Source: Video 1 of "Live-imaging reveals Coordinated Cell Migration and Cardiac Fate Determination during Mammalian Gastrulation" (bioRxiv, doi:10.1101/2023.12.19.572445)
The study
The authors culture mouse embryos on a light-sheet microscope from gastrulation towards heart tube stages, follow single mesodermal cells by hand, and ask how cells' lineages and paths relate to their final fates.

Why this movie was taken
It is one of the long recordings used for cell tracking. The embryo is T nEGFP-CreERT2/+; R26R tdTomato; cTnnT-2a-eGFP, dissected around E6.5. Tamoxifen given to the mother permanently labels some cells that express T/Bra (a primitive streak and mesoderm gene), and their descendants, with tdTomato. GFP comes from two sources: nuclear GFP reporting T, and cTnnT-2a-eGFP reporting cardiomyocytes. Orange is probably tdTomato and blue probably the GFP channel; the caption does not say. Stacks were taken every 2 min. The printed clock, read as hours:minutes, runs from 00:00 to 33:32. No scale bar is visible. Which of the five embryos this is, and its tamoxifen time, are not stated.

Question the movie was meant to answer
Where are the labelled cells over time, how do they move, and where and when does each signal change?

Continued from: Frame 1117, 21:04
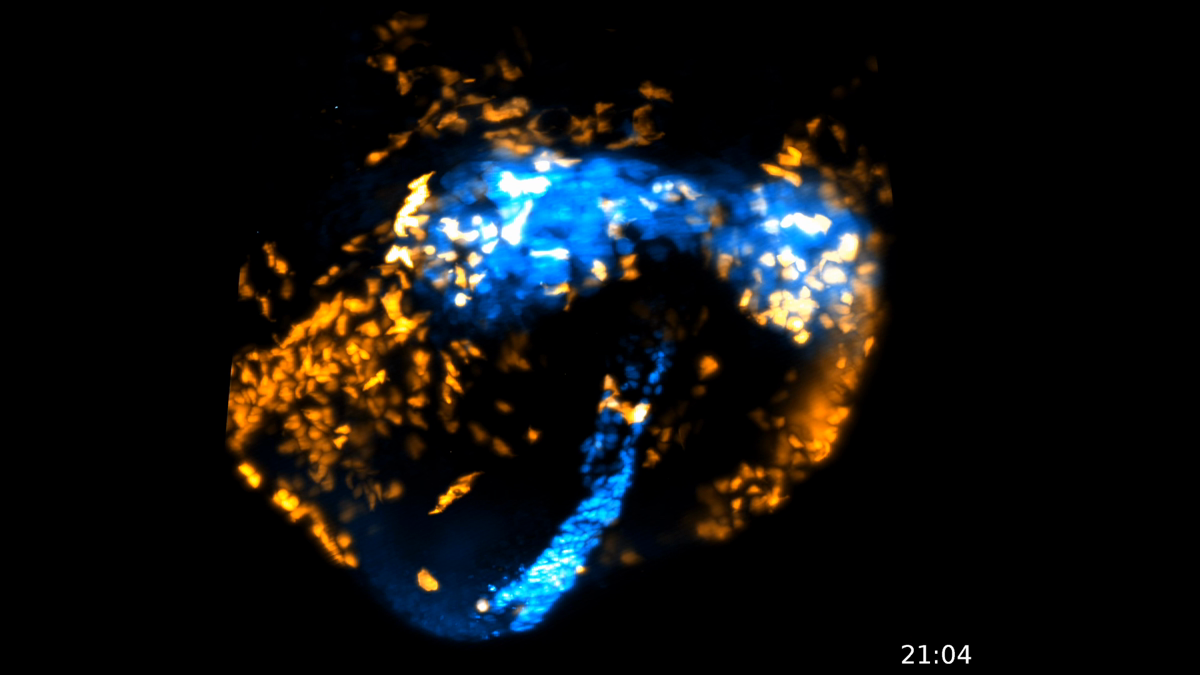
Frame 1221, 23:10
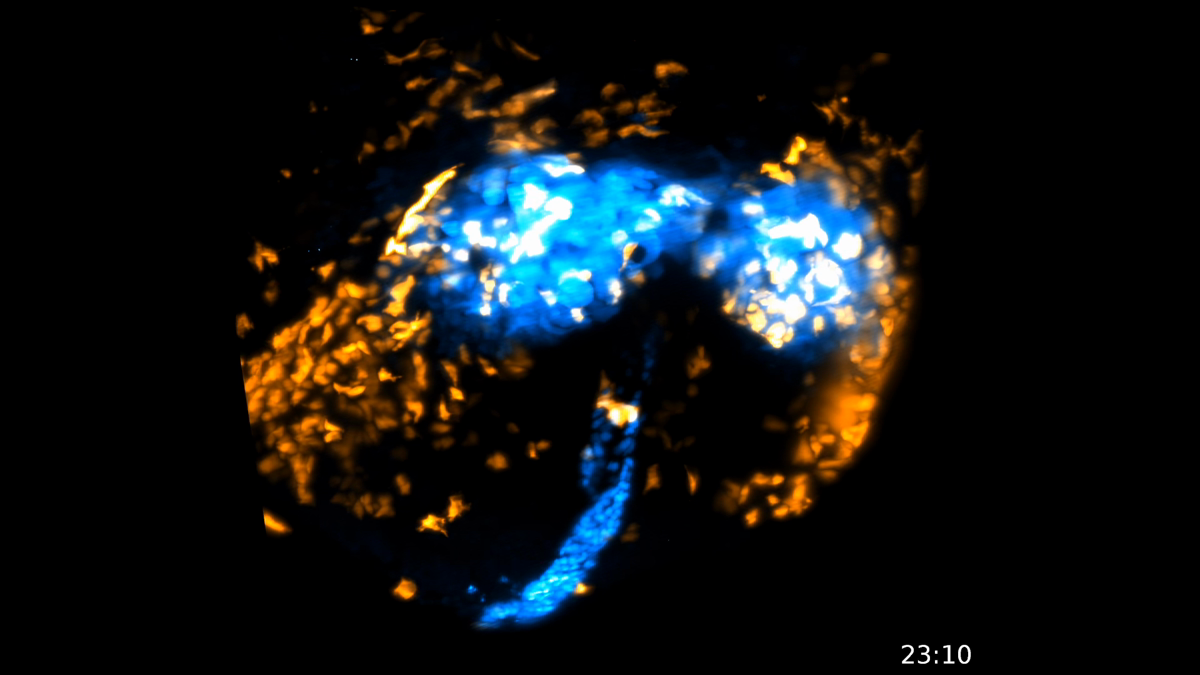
The crescent's two halves are thickening into rounded lobes as probable cTnnT-GFP keeps strengthening, with a darker notch deepening between them over the midline. Cells become individually distinct within the lobes. Rounded, GFP-filled cells and small dark spaces resolve in one, the clearest space being edged by a pale tdTomato cell, while labelled cells outline rounded compartments in the other. In other mouse embryos, crescent cells change from columnar to rounded as they differentiate (PMC5731822), which would fit. Along the first lobe's lateral edge, jagged bright cells stretch into one long, thin arc, perhaps early endothelium, but no marker shows that here.

The midline's proximal nuclei dim further and form two files around a gap, while T persists in the narrowing distal part, which runs on around the tip. The labelled cells on the band draw together into a compact, double-positive-looking group.

The flank mesoderm beyond the lobes stays GFP-negative. The two mid-flank cells loosen from their spindle into a branched pair, while the tip cell stays compact and apart from the midline.

Most of the outer-contour row vanishes abruptly at about 21:54 together with tip background, so altered imaging is likelier than cell loss.

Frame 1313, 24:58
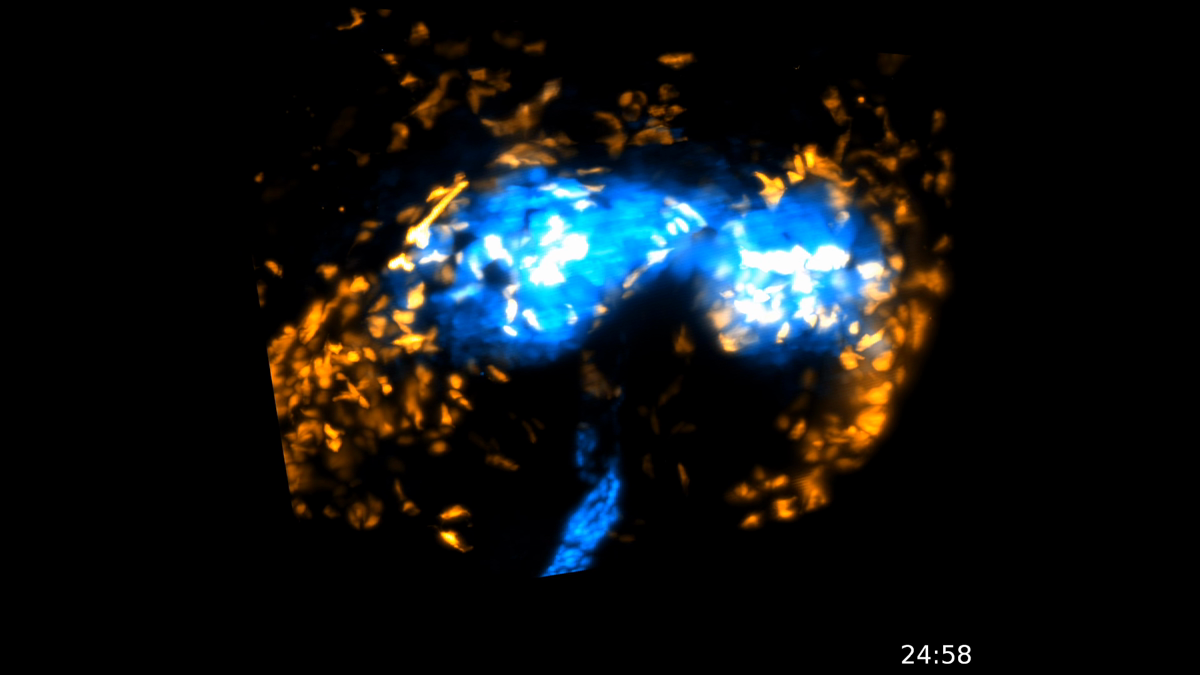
The cardiac crescent is closing up across the midline: GFP fills the dark notch between its two lobes, which had been joined only by a thinner bridge, and the lobe margins facing the midline smooth into a curve. The T-positive band points straight at this junction, as axial mesoderm (notochordal plate leading to the node) would when the embryo is seen from its ventral, anterior side. The filling could be new cTnnT expression, but folding that brings myocardium over the midline could do the same.

Along one lobe's inner margin, the cell-edged hole closes by about 24:04, and tdTomato cells flatten into a row, suggesting an organised tissue edge. In the other lobe, rounded tdTomato cells turn paler and merge into a bright transverse band, consistent with rising cTnnT-GFP, though overlap in depth could contribute.

The double-positive group on the midline dims gradually between about 23:16 and 23:46. Because tdTomato is permanent, these cells probably sank out of the imaged depth or died. The band's distal end and the tip cell are cut off by the imaging boundary, so T is not necessarily lost there. The two mid-flank cells separate and elongate, still apparently GFP-negative.

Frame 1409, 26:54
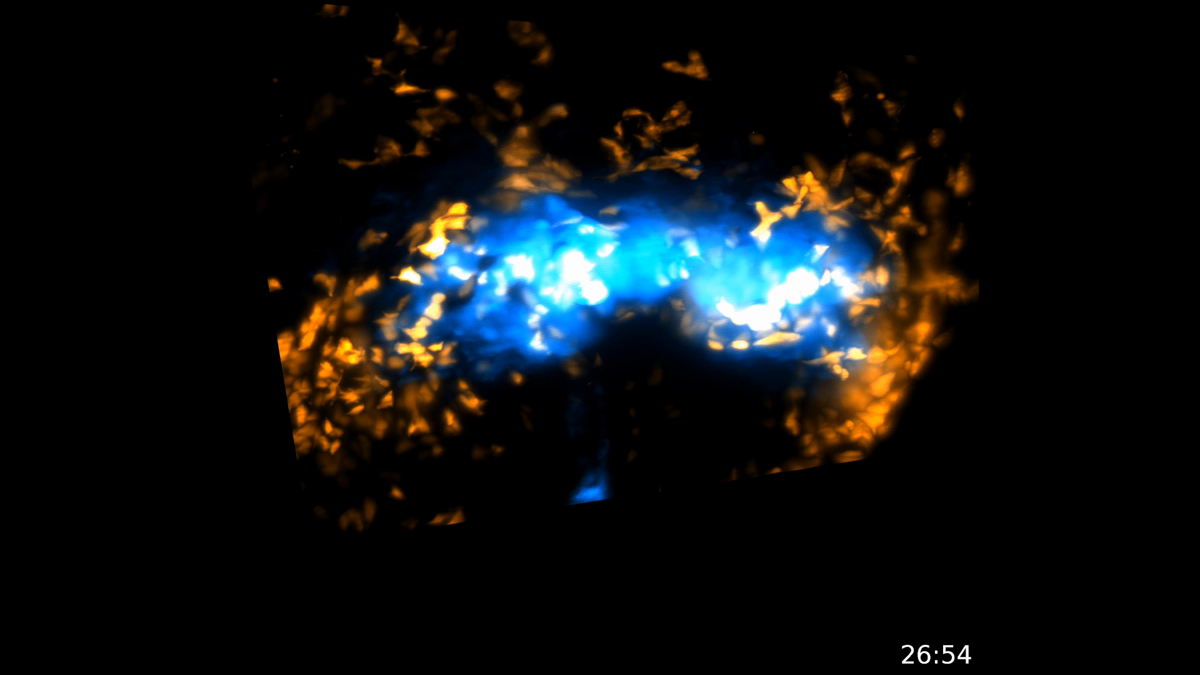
The probable cardiac crescent is consolidating across the midline into a more tube-like arch, while its cells continue to express cTnnT-GFP. The bridge between the lobes thickens and brightens, and the steep dark notch beneath it becomes a shallow curve as its apex shifts distally. In other mouse embryos, foregut folding and merging of the two heart fields remodel the crescent in this way, but no lumen or beating is evident here.

In one lobe, the transverse band of double-positive-looking cells tilts and settles along the inner margin, probably carried by folding as well as rearranging. Beside the other lobe, the long tdTomato arc shortens and thickens into a cluster by about 25:56, so it was not yet a stable vessel wall. Extraembryonic cells above spread into branched, loop-like groups, possibly endothelial.

The crowded flank mesoderm remains largely GFP-negative. The upper axial T signal fades, perhaps through depth change, while the imaging boundary progressively cuts off the distal end and the mid-flank pair.

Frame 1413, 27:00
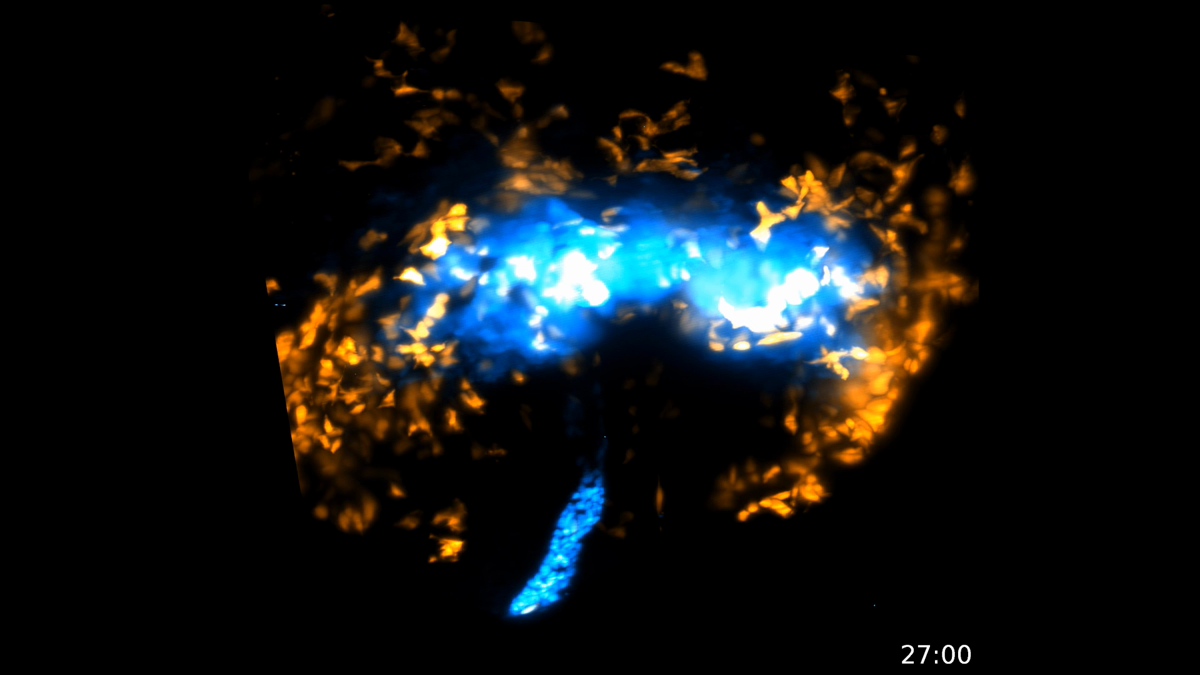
The cardiac crescent and flank mesoderm barely change in these six minutes, but the imaged region now extends farther distally and shows that the axial midline has kept strong T expression. The GFP band is a continuous, gently curved rod of tightly packed nuclei, so its distal end had only been hidden by the imaging boundary. This compact, narrow form supports the axial mesoderm reading, probably notochordal plate leading towards the node, where T is maintained in other mouse embryos. The streak could still contribute at the distal end.

Very few cells in the rod show obvious tdTomato, apart from a pale elongated one at its far end. Most axial cells therefore probably descend from cells that tamoxifen did not label, or began expressing T after its activity had waned. The nearly signal-free stretch between rod and heart remains, through either lower T or greater depth.

Newly visible GFP-negative tdTomato cells flank the midline in separate clusters, one curving around a dark space, showing that labelled mesoderm extends well distal to the heart.

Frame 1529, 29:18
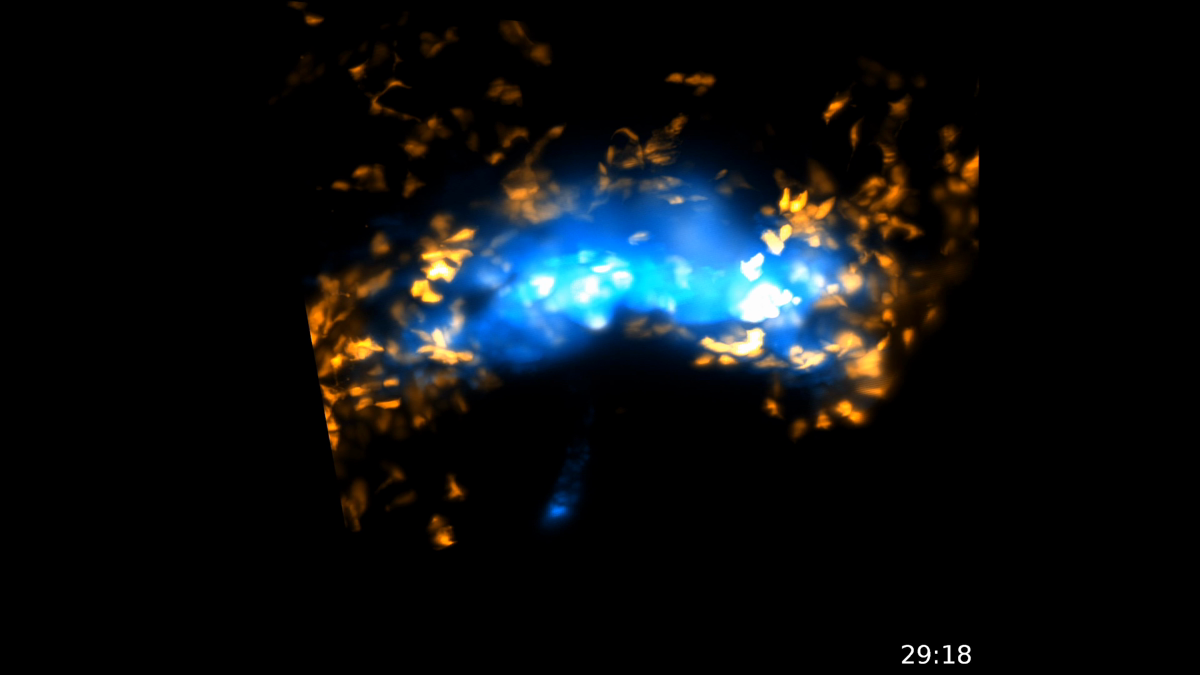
The cardiac crescent is folding into a more continuous, tube-like arch. The notch beneath the bridge flattens, and from about 28:08 a diffuse cTnnT-GFP dome extends proximally over one lobe, probably differentiating myocardium bulging outwards, although deeper, blurred tissue could contribute. In that lobe, the transverse double-positive band breaks up: some cells gather into a compact group within the GFP, while others form a tdTomato-dominant row along the inner margin. These may be different layers, but lost overlap is also possible.

Just proximal to the arch, one tdTomato cell frays into a comb-like sheet from about 28:50, and its teeth change from one stack to the next. Repeated movement during a stack could produce this, and early contractions are expected around this stage in other mouse embryos (PMC5059139). Similar banding also appears in cells well away from the heart, however, so it does not pinpoint a beat. Nearby extraembryonic cells extend long, thin processes, consistent with vessel formation.

Flank cells beside the other lobe elongate and converge into a star-like group, showing continued rearrangement. The T-positive rod shortens and dims after 28:30 as distal flank cells disappear too, favouring loss from the imaged volume over T shutdown.

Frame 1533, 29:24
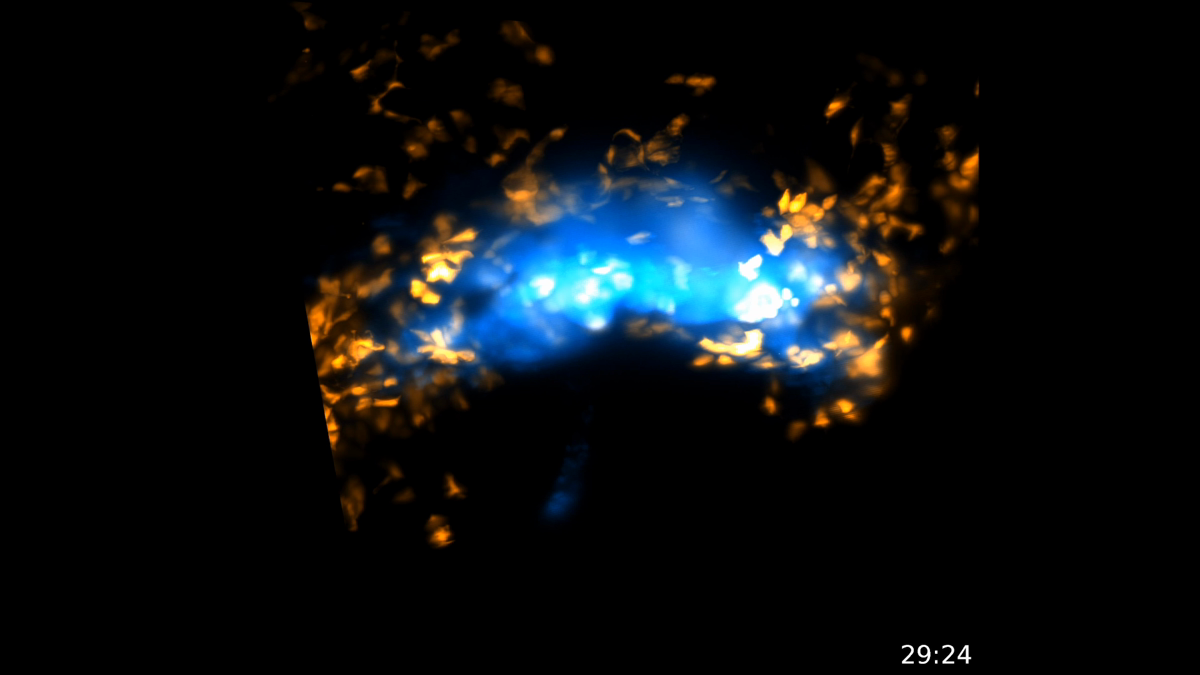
The heart and its surroundings keep essentially the same form over these six minutes, as expected when folding takes hours. The cTnnT-GFP arch, its faint proximal dome, the compact double-positive group and the tdTomato row along the inner margin all stay in place, so none of these cells visibly changes fate or neighbours.

The comb-like tdTomato cell just proximal to the arch keeps its position and overall sheet-like shape, but its teeth are rearranged in every stack: they are jagged at 29:20 and partly merged, with a fringed edge, by 29:24. Such rapid change suits distortion by movement during the stack better than stable protrusions. Early contractions remain possible, but no beat is resolved, and whole-embryo movement or drift could do the same.

The distal end of the T-positive axial rod dims abruptly after 29:20 while keeping its position. Because nuclear GFP protein would hardly disappear in four minutes, this is most likely altered imaging depth, not T shutdown.

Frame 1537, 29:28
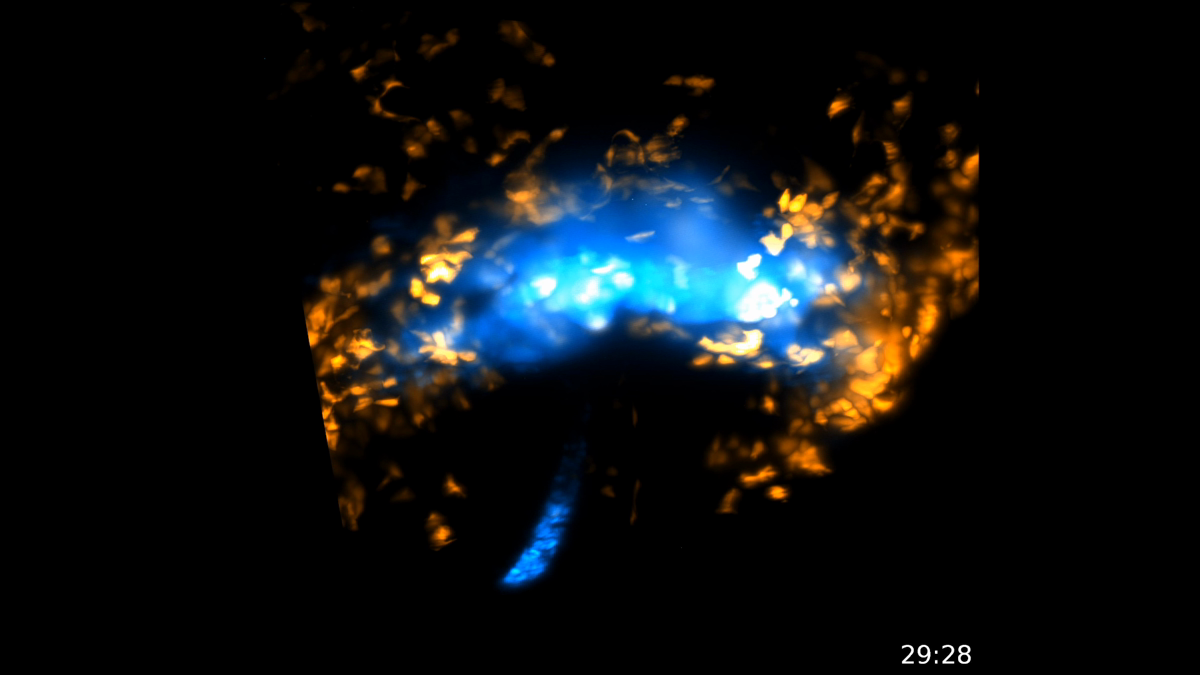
The heart hardly changes in these four minutes, while deeper or more distal tissue comes back into the imaged volume. The cTnnT-GFP arch, the compact double-positive group and the tdTomato row keep their positions, whereas dozens of cells appear around them at once, far too fast for division, migration or new reporter synthesis.

The T-positive axial rod returns bright and longer, with tightly packed nuclei to its distal end. This supports the earlier view that its dimming was optical and that axial cells still maintain T, as notochordal plate does in other mouse embryos. Its proximal part stays weaker, through lower T or greater depth.

Beside one heart lobe, the flank proves to hold a dense, curved band of GFP-negative tdTomato cells, many polygonal and closely apposed. They are probably a cohesive mesodermal layer, although endoderm is possible, so the sparse flank seen before understated the labelled population. Near the rod, a few thin tdTomato cells lie along the body axis, perhaps early aortic endothelium, but no marker identifies them.

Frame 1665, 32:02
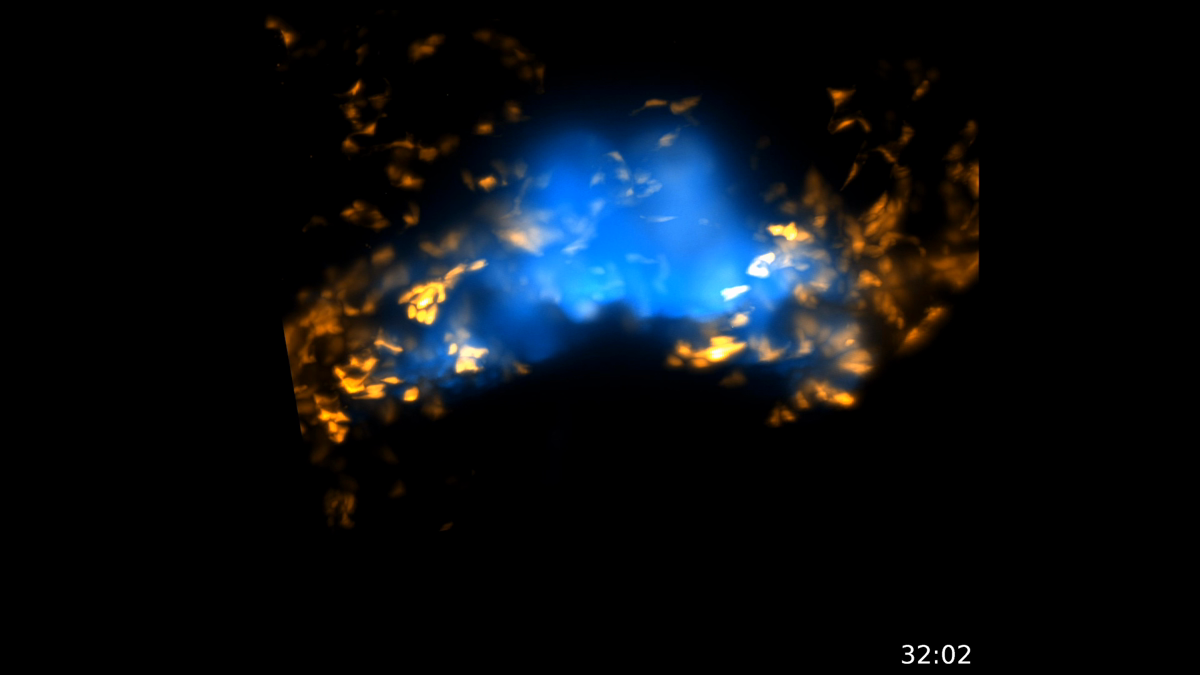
The heart is bulging out of the plane of the old crescent, probably as the folding myocardium forms an early heart tube. The faint cTnnT-GFP dome grows proximally throughout, gains a second rounded lobe from about 30:18, and ends with a shallow cleft between the two. Meanwhile the intense transverse band fades, so differentiated tissue is probably being redistributed or moving deeper, rather than losing cTnnT. No lumen is resolved.

The compact double-positive group breaks up by 30:44, leaving a few elongated cells strung obliquely along that lobe's lateral side. Since tdTomato is permanent, the others were probably carried deeper or outside the imaged volume. The tdTomato-dominant row along the inner margin stays together.

Proximally, the comb-like cell keeps its teeth until about 30:40, then gives way to small, scattered cells over the dome, possibly endothelial or pericardial. Fine streaking persists nearby but also marks cells far to the side, so it cannot be credited to contraction.

The T-positive rod shortens and disappears by 32:02 alongside distal tdTomato cells, again favouring loss from view over T shutdown.

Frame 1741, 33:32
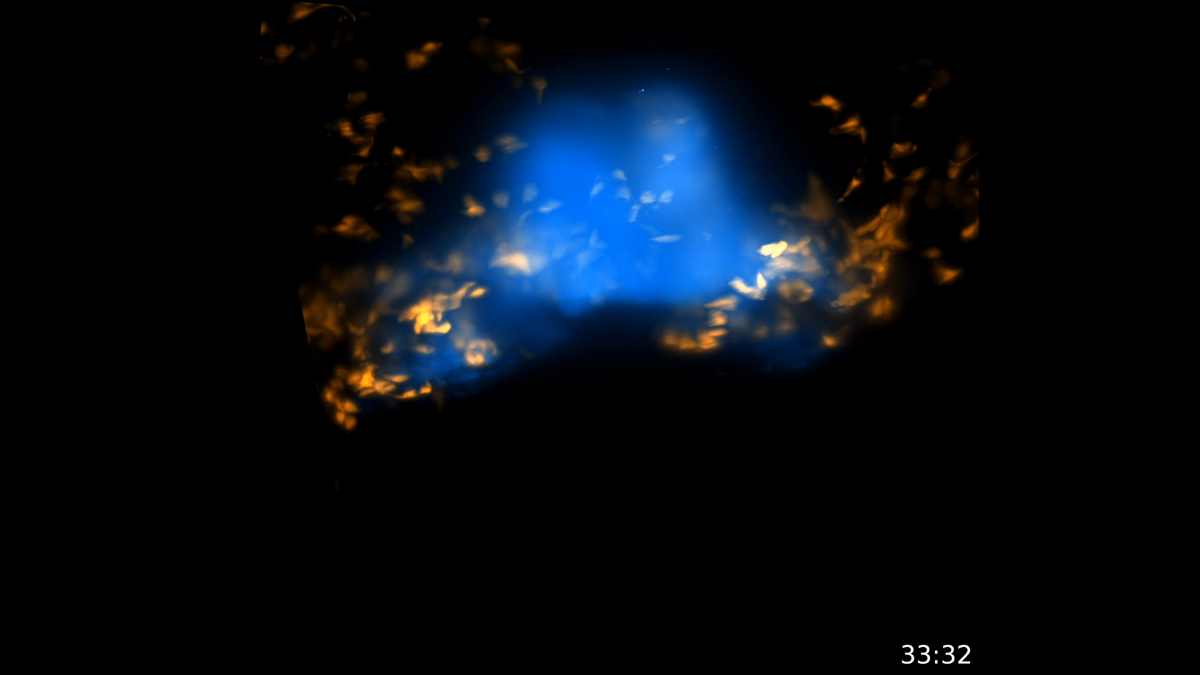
The heart keeps folding: its myocardium is probably rolling as well as bulging outwards. The inner margin shifts proximally and smooths, while small pale tdTomato cells over the dome move distally towards it and largely keep their arrangement. These scattered cells are therefore probably carried by the bending tissue more than crawling. cTnnT-GFP remains strong across the dome, but the bright patches along the inner margin fade into an even haze, fitting tissue moving deeper or out of focus. A tube is plausible, but neither a lumen nor a beat is resolved.

On the lateral side of one lobe, the compact double-positive pair opens into a V from about 32:46, so these neighbours are still rearranging. The row along the inner margin dims and lines up with the cells above it. Faint GFP becomes clearer at that lobe's distal end, possibly differentiating inflow myocardium.

Distal flank clusters drop from view and the T-positive rod does not return, so the movie cannot show their final state.

